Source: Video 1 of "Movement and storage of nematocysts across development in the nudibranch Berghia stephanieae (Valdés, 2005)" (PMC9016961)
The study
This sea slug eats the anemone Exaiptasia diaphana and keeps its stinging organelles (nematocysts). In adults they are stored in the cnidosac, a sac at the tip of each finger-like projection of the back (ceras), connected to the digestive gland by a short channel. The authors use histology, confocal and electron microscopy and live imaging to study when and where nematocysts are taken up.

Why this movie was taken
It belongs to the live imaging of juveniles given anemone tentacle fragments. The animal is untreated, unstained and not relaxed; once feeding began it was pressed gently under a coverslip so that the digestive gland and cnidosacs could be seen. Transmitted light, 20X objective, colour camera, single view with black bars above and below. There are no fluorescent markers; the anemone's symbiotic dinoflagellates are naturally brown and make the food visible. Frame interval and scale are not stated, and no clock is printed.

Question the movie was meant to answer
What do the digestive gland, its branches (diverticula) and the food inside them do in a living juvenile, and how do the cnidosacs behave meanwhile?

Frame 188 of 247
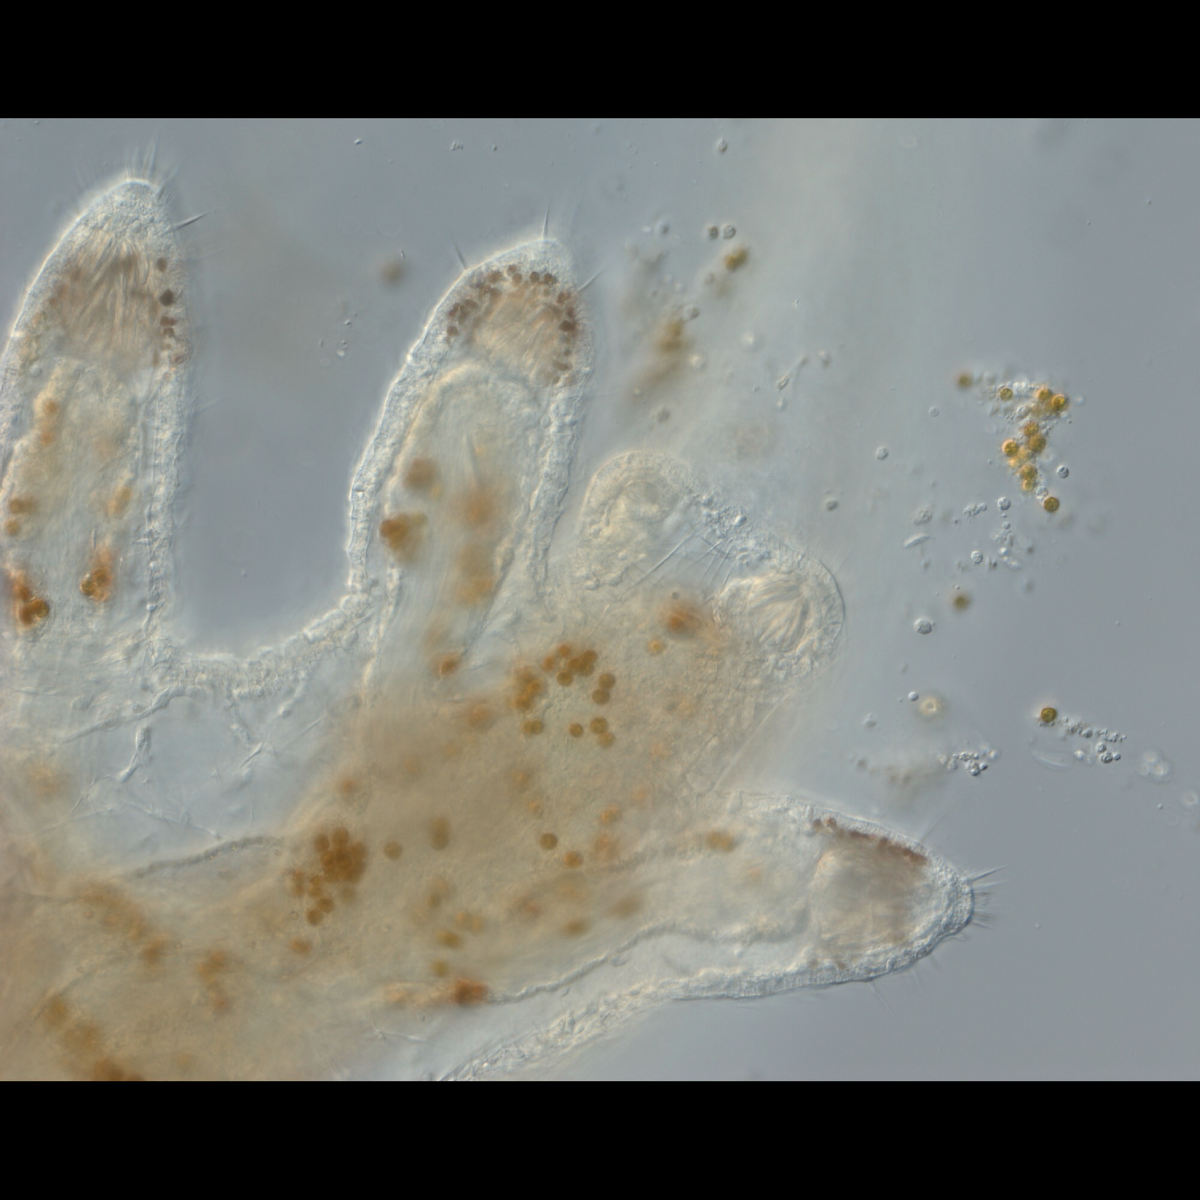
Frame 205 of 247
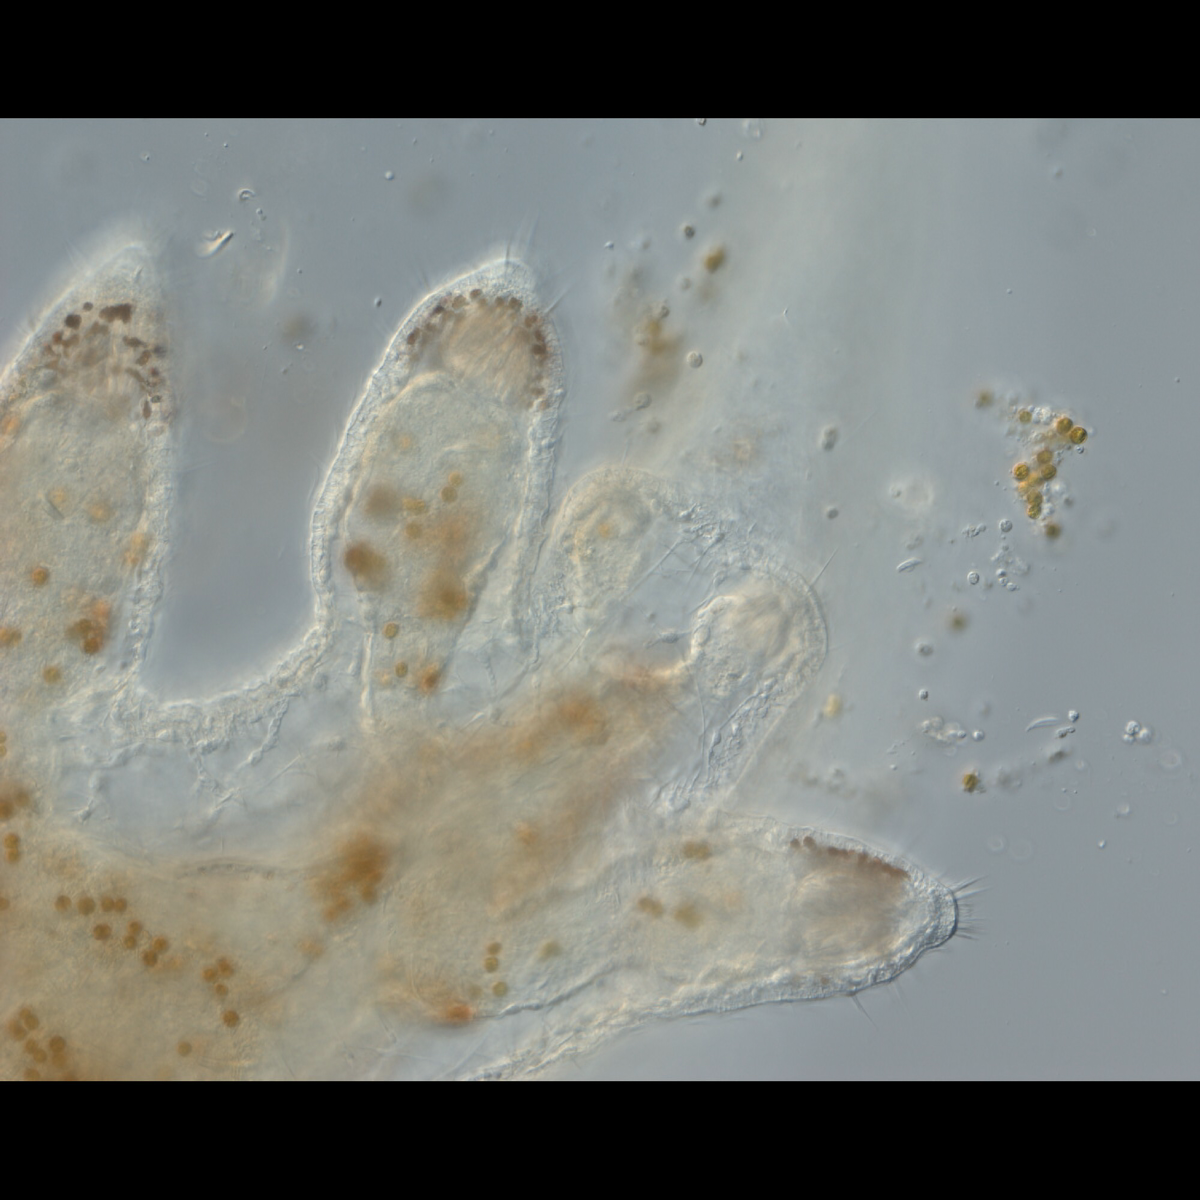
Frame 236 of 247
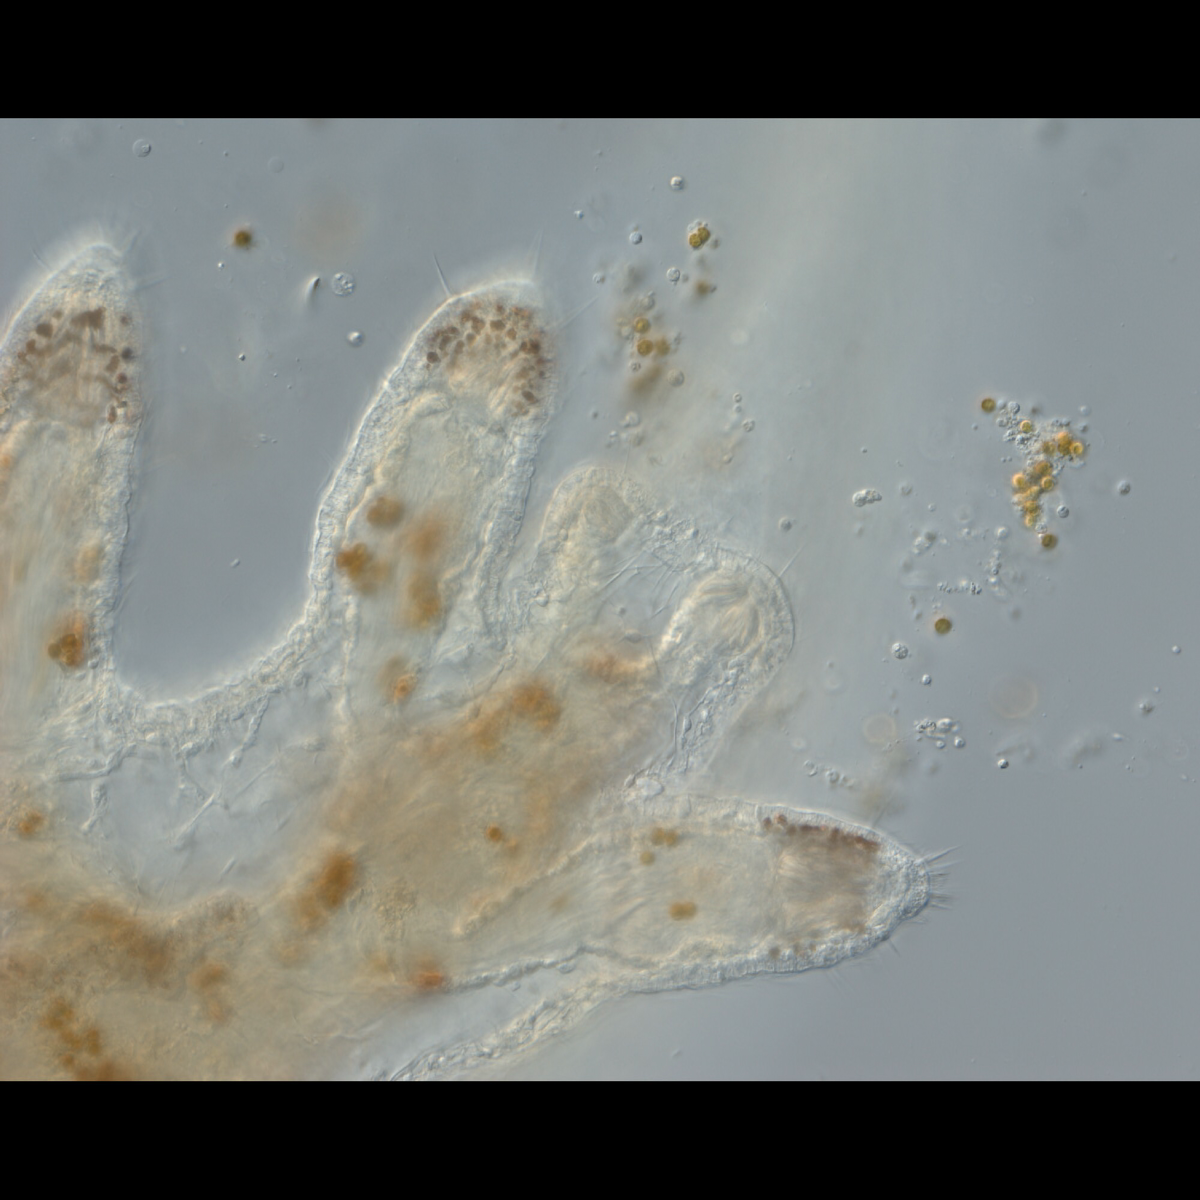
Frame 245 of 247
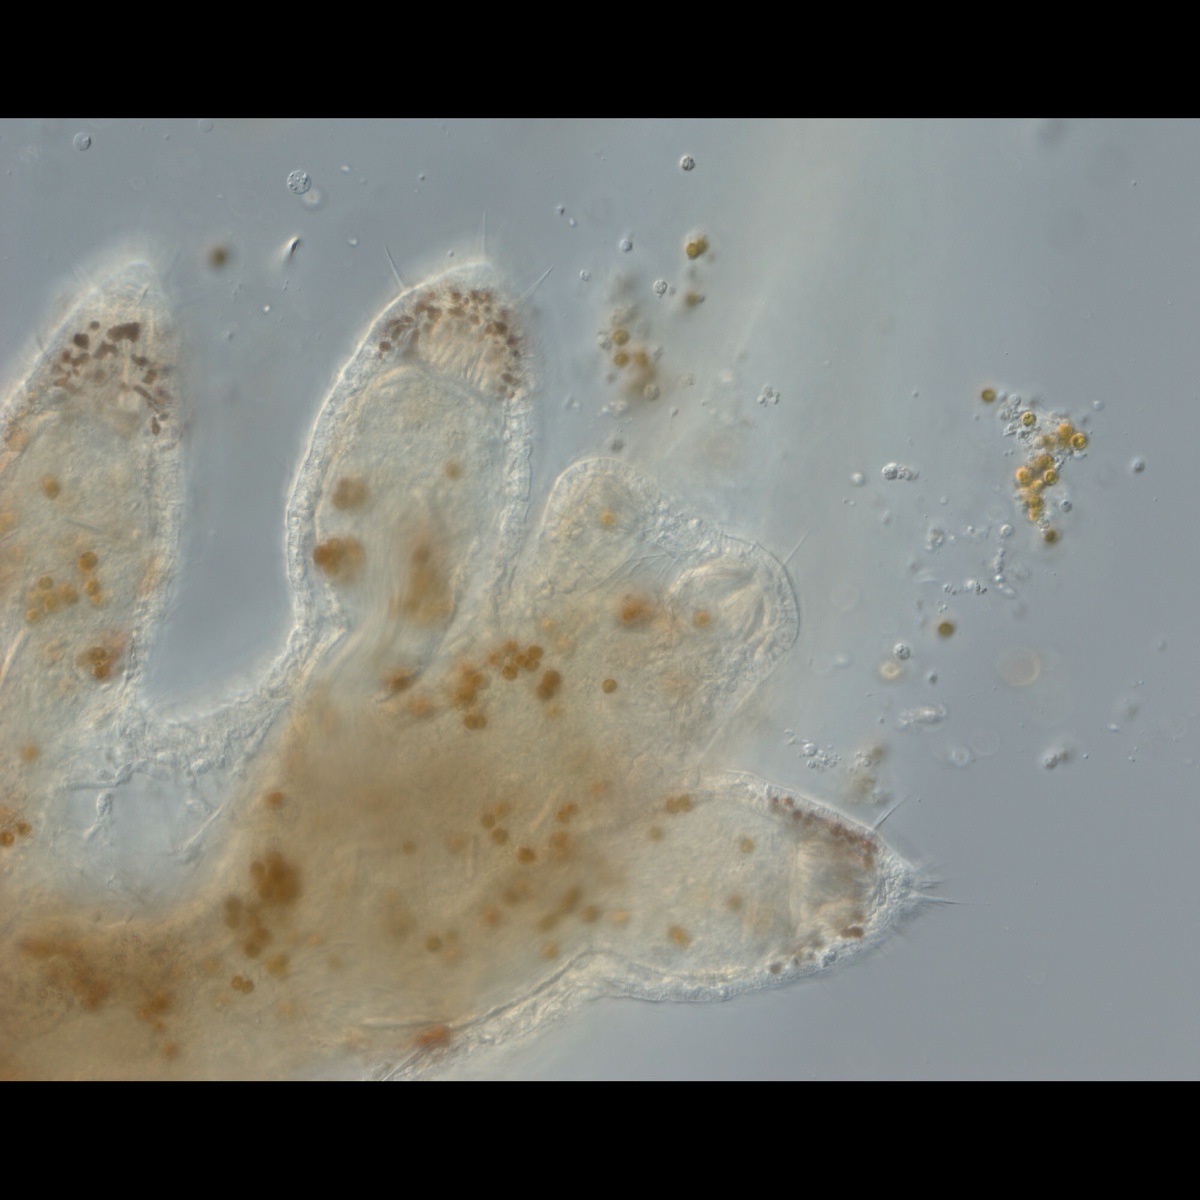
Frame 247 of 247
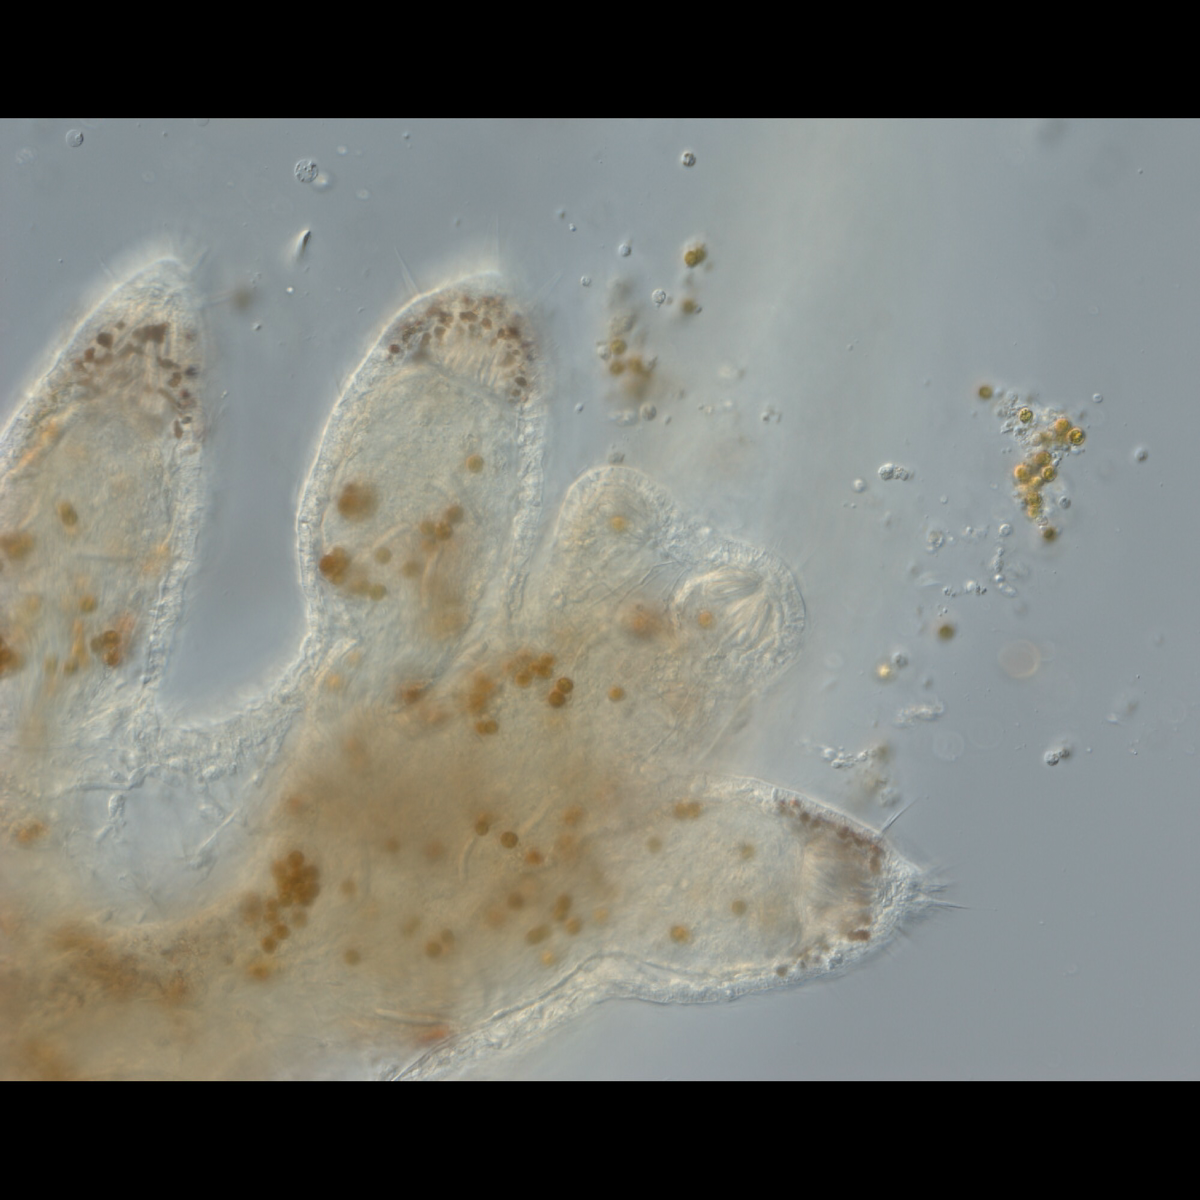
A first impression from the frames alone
A dinoflagellate moves into the space behind the nematocyst bundle of a young cnidosac as the gland fills. Seen: the outer chamber swells against the young sac. A single dinoflagellate waits at the sac's neck, moves about two cell diameters in two frames to lie behind the streaked bundle, then shifts slightly deeper and back while the bundle stays put. Inference: filling pressure forces particles through an already open entrance, and the sac base is a free lumen while the nematocysts are anchored distally. It is a second sac with the same kind of event, which makes chance overlap a weaker explanation for both.

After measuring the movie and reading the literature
Alga slips into a young slug's stinging sac
In one of ten gut fillings, a single algal cell moved to the base of a small young sac holding stolen stingers in a baby sea slug, and apparently into it, an event of the kind the source paper already describes.

A young Berghia feeds on an anemone, and its gut pushes food, including brown algal cells, rhythmically into its branches. At the outer end of one lobe sits a small young cnidosac with a streaked nematocyst bundle. Does an algal cell enter the space behind that bundle as the lobe fills?

The limits come first. Depth cannot be tested in a single focal plane, so 'inside the sac' is an inference. Of ten lobe fillings, one brings a cell clearly within the sac outline, one is ambiguous, and eight show none.

The motion itself is real. One cell is followed from frame 237 to the end. It lies 57 px from the bundle centre at 237, retreats to about 90 px by 240-242, then moves to 41 px by 245. The bundle keeps 52-53 px from the distal wall and the cell does not follow the gland-edge pigment, so it is a free particle passing a fixed bundle. The inward step coincides with the lobe's brown fraction rising from 0.709 to 0.839. The brown level around the cell matches the bundle, not the gland, which favours a place inside the sac.

Two details of the first report change. The cell did not simply wait at the neck: it was nearer at 237 and backed off while the lobe was already filling. Its last 'deeper and back' move is mainly sideways. With the eight empty fillings, the first change means swelling alone is not enough; pressure as the cause is untested. The neighbouring bud also shows a cell, blurred and with no visible entry path, so it adds little.

The source paper already reports this kind of event. Its abstract says dinoflagellates enter the nascent cnidosac; its text says the channel opens and closes with gut contractions; Fig. 7 shows cells entering and leaving within about a second; Fig. 8B draws one loose in the lumen. Additional file 4 is more convincing than this movie. Fixed juveniles show none in the sacs (Fig. 4), which suggests such entries are brief. The literature search found no other live record.

One difference remains. In both other movies entry accompanies narrowing of the local branch; here, once, it accompanies swelling of the adjoining lobe. Particles following flow from the emptying compartment could explain both, but one event cannot show it. The finding is a minor extra example, in one small sac, of a published result.

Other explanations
1. Projection: the cell lies in a gland pocket above or below the sac base. About 25%. For: single plane, animal pressed flat, gland borders the base and seems to overlap its lower edge at 217-223. Against: sac-like colour around the cell, unbroken outline, shared focus; true entries occur in Additional file 4.
2. Cell carried with gland wall or tissue drift. Under 5%: wall, bundle and pigment tracks differ from the cell's.
3. Different cells taken as one. About 10% for 237 to 238, low later, since size and amplitude are continuous.
4. Uptake into a sac cell. Under 3%: 0.2 s steps with reversal do not fit, and none is seen retained in fixed animals.

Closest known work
Nearest, opened: PMC9016961, the source paper: same species, same kind of event, same mechanism proposed. Left as new: only one more example, in a smaller sac, and its timing with swelling of the adjoining lobe.
PMC6234619 (opened at passages): single entrance from gland to cnidosac; a distal sac with only zooxanthellae in Bulbaeolidia alba; no live movement.
PMC9670572 (opened at passages): cnidosac lumen and muscular sphincter in Fionidae, fixed tissue; no dinoflagellate entry in the passages read.
PMC12205514 (opened at passages): cnidophages target nematocysts only; gene expression, no particle motion.
PMC12590869 (search result only, not opened): nematocyst incorporation in another aeolid.

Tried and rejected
Automatic detection of orange spots in the sac failed as a count: 517 hits, mostly colour fringes on nematocysts. Replaced by a by-eye check of the tracked sac, every second frame and five frames in each of 10 detected fillings; brief entries between sampled frames could be missed. Sac-base texture tracking was unreliable (scores 0.41-0.54 at some steps). In Additional file 4, later small rises of brown in the sac (frames 17-21 with a wide branch, 29-34 with a narrow one) do not follow the simple inverse relation, which was computed for frames 1-16 only. Tests that could not be run: depth of the cell, lumen pressure, opening of the entrance, later fate. Micrometres not derived. Frame time of 0.2 s is inferred from Additional file 3's clock and from Fig. 5 times matching frames 31-36.

